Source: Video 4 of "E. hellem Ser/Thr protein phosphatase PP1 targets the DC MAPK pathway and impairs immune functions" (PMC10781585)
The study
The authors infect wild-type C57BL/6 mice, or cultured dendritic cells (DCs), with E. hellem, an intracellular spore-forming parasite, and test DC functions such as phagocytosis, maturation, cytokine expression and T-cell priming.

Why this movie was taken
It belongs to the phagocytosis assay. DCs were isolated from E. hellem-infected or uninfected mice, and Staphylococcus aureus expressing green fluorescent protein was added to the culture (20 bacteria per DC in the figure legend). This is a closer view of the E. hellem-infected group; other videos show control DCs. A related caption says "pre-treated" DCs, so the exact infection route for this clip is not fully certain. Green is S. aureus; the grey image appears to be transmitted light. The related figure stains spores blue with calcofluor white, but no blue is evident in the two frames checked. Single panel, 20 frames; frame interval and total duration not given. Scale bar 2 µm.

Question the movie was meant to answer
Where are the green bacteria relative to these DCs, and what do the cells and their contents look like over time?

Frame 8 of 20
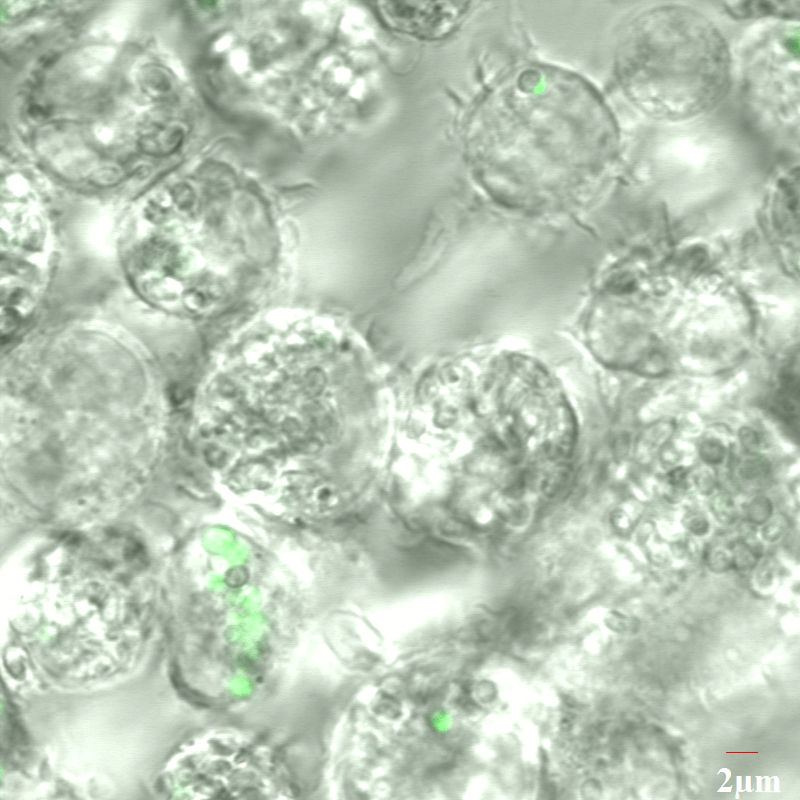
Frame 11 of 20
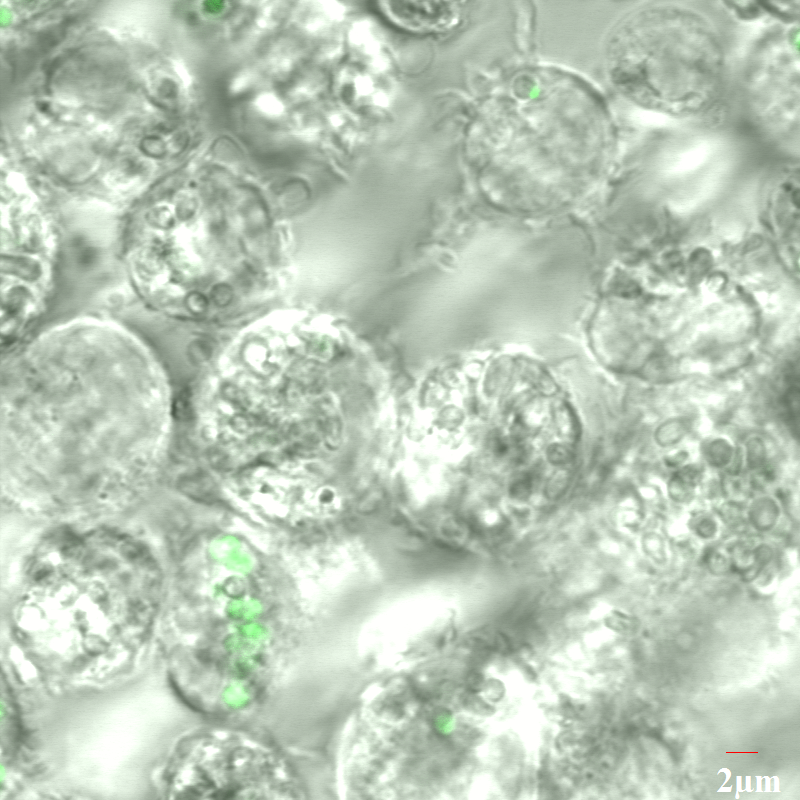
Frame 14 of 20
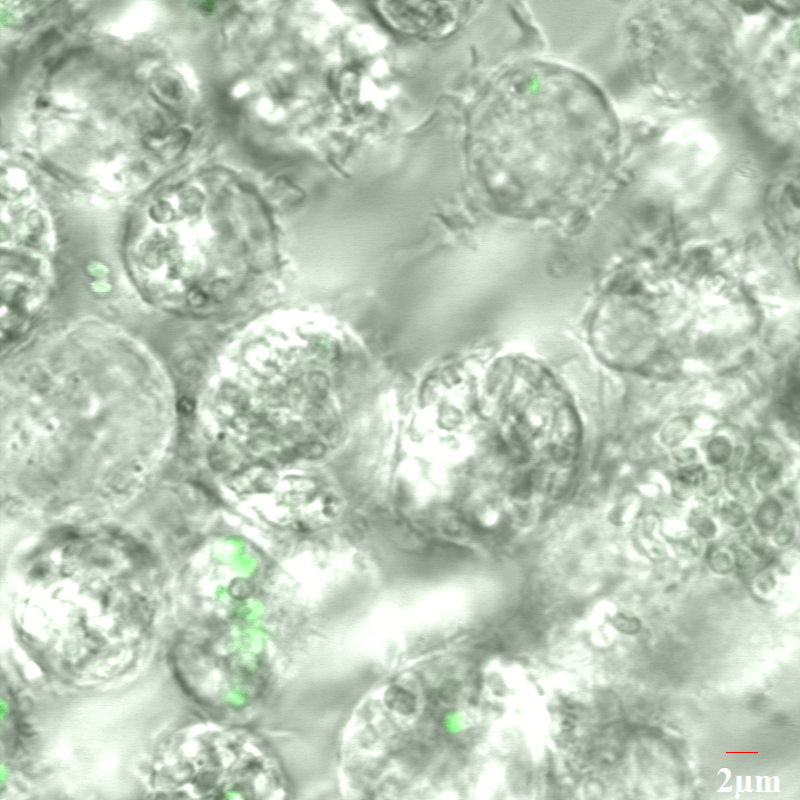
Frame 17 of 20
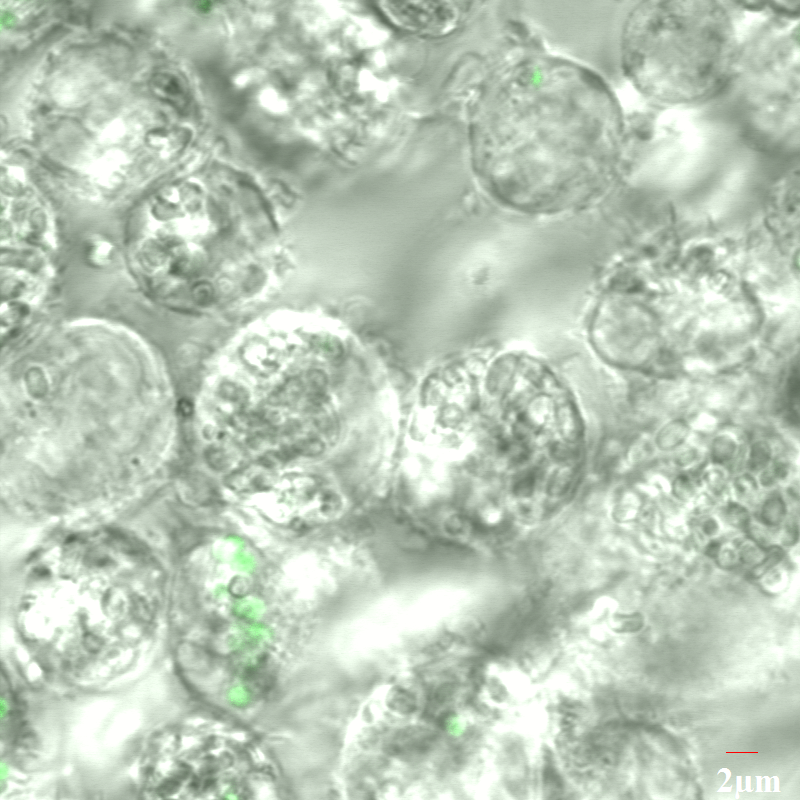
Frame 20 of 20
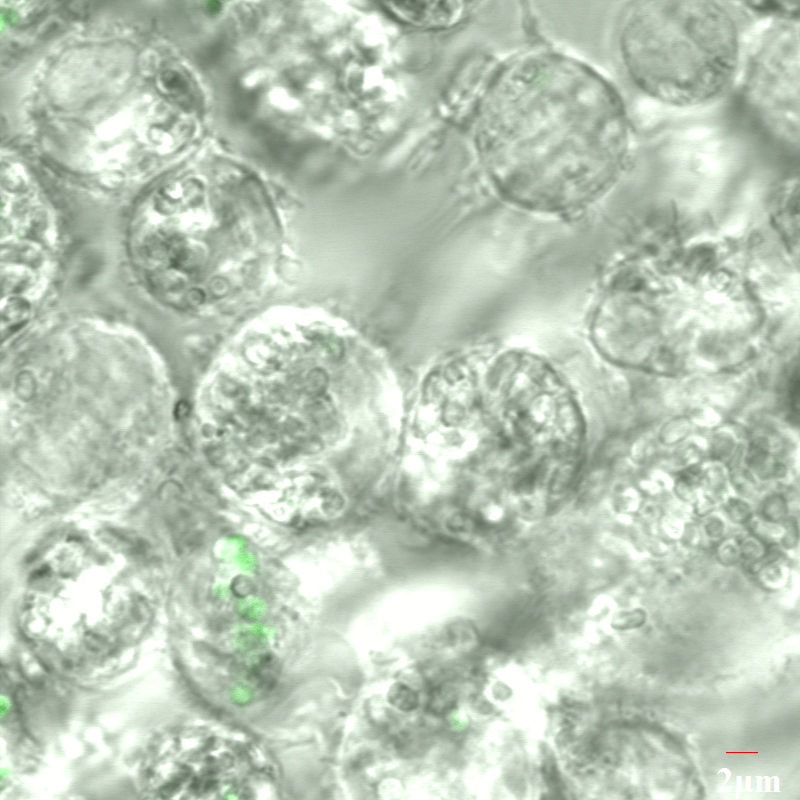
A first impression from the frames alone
Extracellular cocci tumble vigorously but never leave one small gap, as if tethered or caged. Seen: a dark blur is already in the gap in frames 10-12. It becomes hazy GFP (13), two bright bodies (14), a streak (15), two bright bodies near the DC (16), a compact body moving away (17-18), a GFP haze further up (19) and a blur back near the start (20). By eye the positions span only about 3 by 4 µm, although single steps reach roughly 2-3 µm (for example 19 to 20). Established: S. aureus has no flagella, and a truly free micron-sized body should wander out of view over enough time. Inference: something may limit its range, such as an invisible DC filopodium or veil, a sticky matrix strand, or the walls of the pocket. A tether would mean early capture without engulfment. The earlier notes called this free tumbling and did not use the long residence as evidence. The unknown frame interval is the main weakness, and different clumps could also be passing through in turn.

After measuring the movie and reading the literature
Drifting bacteria stay in gap between cells
One small clump of bacteria jiggled for eleven frames in a narrow space between immune cells without leaving, and random drifting between the cell walls can explain this, although a loose attachment cannot be ruled out.

What could not be tested comes first. No movie offers a matched gap, no membrane label shows or excludes a strand, and neither the frame interval nor vertical motion is known. The one comparison between walls and a spring-like restraint did not favour walls.

What is seen is sound but small: one clump, in one gap of one movie, visible in 11 of 11 frames from 10 to 20. After drift correction it ranges over about 2.6 by 3.8 µm with steps of 1.7 µm rms, and its mean squared displacement hardly rises. Random walks with the same steps are this compact only 1.4% of the time. Whether it is always the same clump is inferred, as fluorescence is absent in 6 of the 11 frames and the lobe count varies.

My preferred cause, at about 62%, is loose drifting between cell walls. The gap is 4.3 µm wide, and the centre of the clump comes within about 1 µm of each side. Simulated diffusion inside the drawn outline, with squared steps of 2-4 µm² per frame, is as compact in 14-65% of runs; without walls, at 2.8-4 µm², in 0.9-4.9%. The V1 pair has a similar squared step, 3.9 µm², in open field but spreads over 6.8 by 8.1 µm.

Three measurements went against this. A tuned spring restraint matched step and range together in up to 33% of runs, against 18-20% for walls and 3% for free motion. Moving the hand-drawn walls outward by 8 px cut the wall fit to 3-34%. In control Video 2 a two-lobed body, faintly green at best, stayed within 2.1 by 2.3 µm for 20 frames with no side walls. So restricted tumbling occurs in 1 of 4 other tracked bodies, and in a control. An attachment to a cell, strand or dish therefore stays at about 22%, although no strand to the clump is resolved in any of the 11 frames.

The nearest paper opened, PMC5491521, reports confined Brownian motion of S. aureus tethered to glass, of tens of nanometres. PMC3791455 shows filopodia holding bacteria before uptake. The source paper says bacteria float outside infected DCs and shows this in Fig 2A; Fig S1 and Table S3 are unrelated.

The first reader's observation is confirmed. The broad inference that something limits the range is supported for this one track; which thing does so is not settled. Nothing here links it to E. hellem or to impaired uptake.

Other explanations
(1) A loose attachment, to a cell process, matrix strand or the dish: about 22%. FOR: spring fit at least as good as walls; in control V2 a two-lobed body stays within 2.1 x 2.3 µm for 20 frames in an open field with flat mean squared displacement (1.1-1.7 µm²), and a thin DC process reaches it in frames 9-10, though it was equally restricted before and after. AGAINST: no strand is resolved to the clump in 0 of 11 frames; the motion is wider than V2 (1.24 against 0.84 µm); S. aureus stuck to glass by molecular tethers vibrates only 17-25 nm (PMC5491521), which does not exclude a long flexible strand.
(2) Different clumps in turn: about 6%. FOR: GFP is absent in 6 of 11 frames and lobe count varies. AGAINST: GFP loss goes with defocus, as for the V1 pair, and never two well separated clumps at once.
(3) Unconfined short diffusion: about 6%. FOR: V3 bodies also stay within 5-8 µm in wider spaces over 9-11 frame windows, so residence alone proves nothing. AGAINST: 1-2% as compact when step size matches.
(4) Drift or focus artefact, or other: about 4%. Residual drift of about 4 px against a 39-62 px extent rejects it for the lateral motion.

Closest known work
PMC10781585 (source, opened in part): floating extracellular cocci reported; motion not analysed.
PMC5491521 (opened), the nearest known: confined Brownian motion of S. aureus with flattening mean squared displacement; same kind of motion, but on glass, in a named tether model, and tens of nanometres.
PMC3791455 (opened): macrophage filopodia hold surface-bound E. coli up to 40 min before uptake; nearest for the tether idea, different cell and bacterium.
PMC13330375 (opened by keyword): live neutrophil-E. cuniculi imaging; no confined extracellular bacterium in passages returned.
PMC7513090 (abstract only): cage effect by neighbouring particles.
Left as new: only this one micron-scale track beside DCs, with cause unproven.

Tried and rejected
Drift and duplicate checks. Green-only tracking failed on defocus. Residence time alone rejected as evidence (V3). Random-direction null rejects a free walk (P about 0.014). Wall simulation fits, but shifted-wall and spring-restraint checks weakened my first conclusion that a tether is nearly excluded. V2 body tracked as a further control and went against it too. Absolute diffusion constant not attempted: interval unknown. Controls are unmatched: two V3 bodies are not green, and the V2 body is out of focus and only faintly green, clearest in frame 2, so its identity is uncertain.

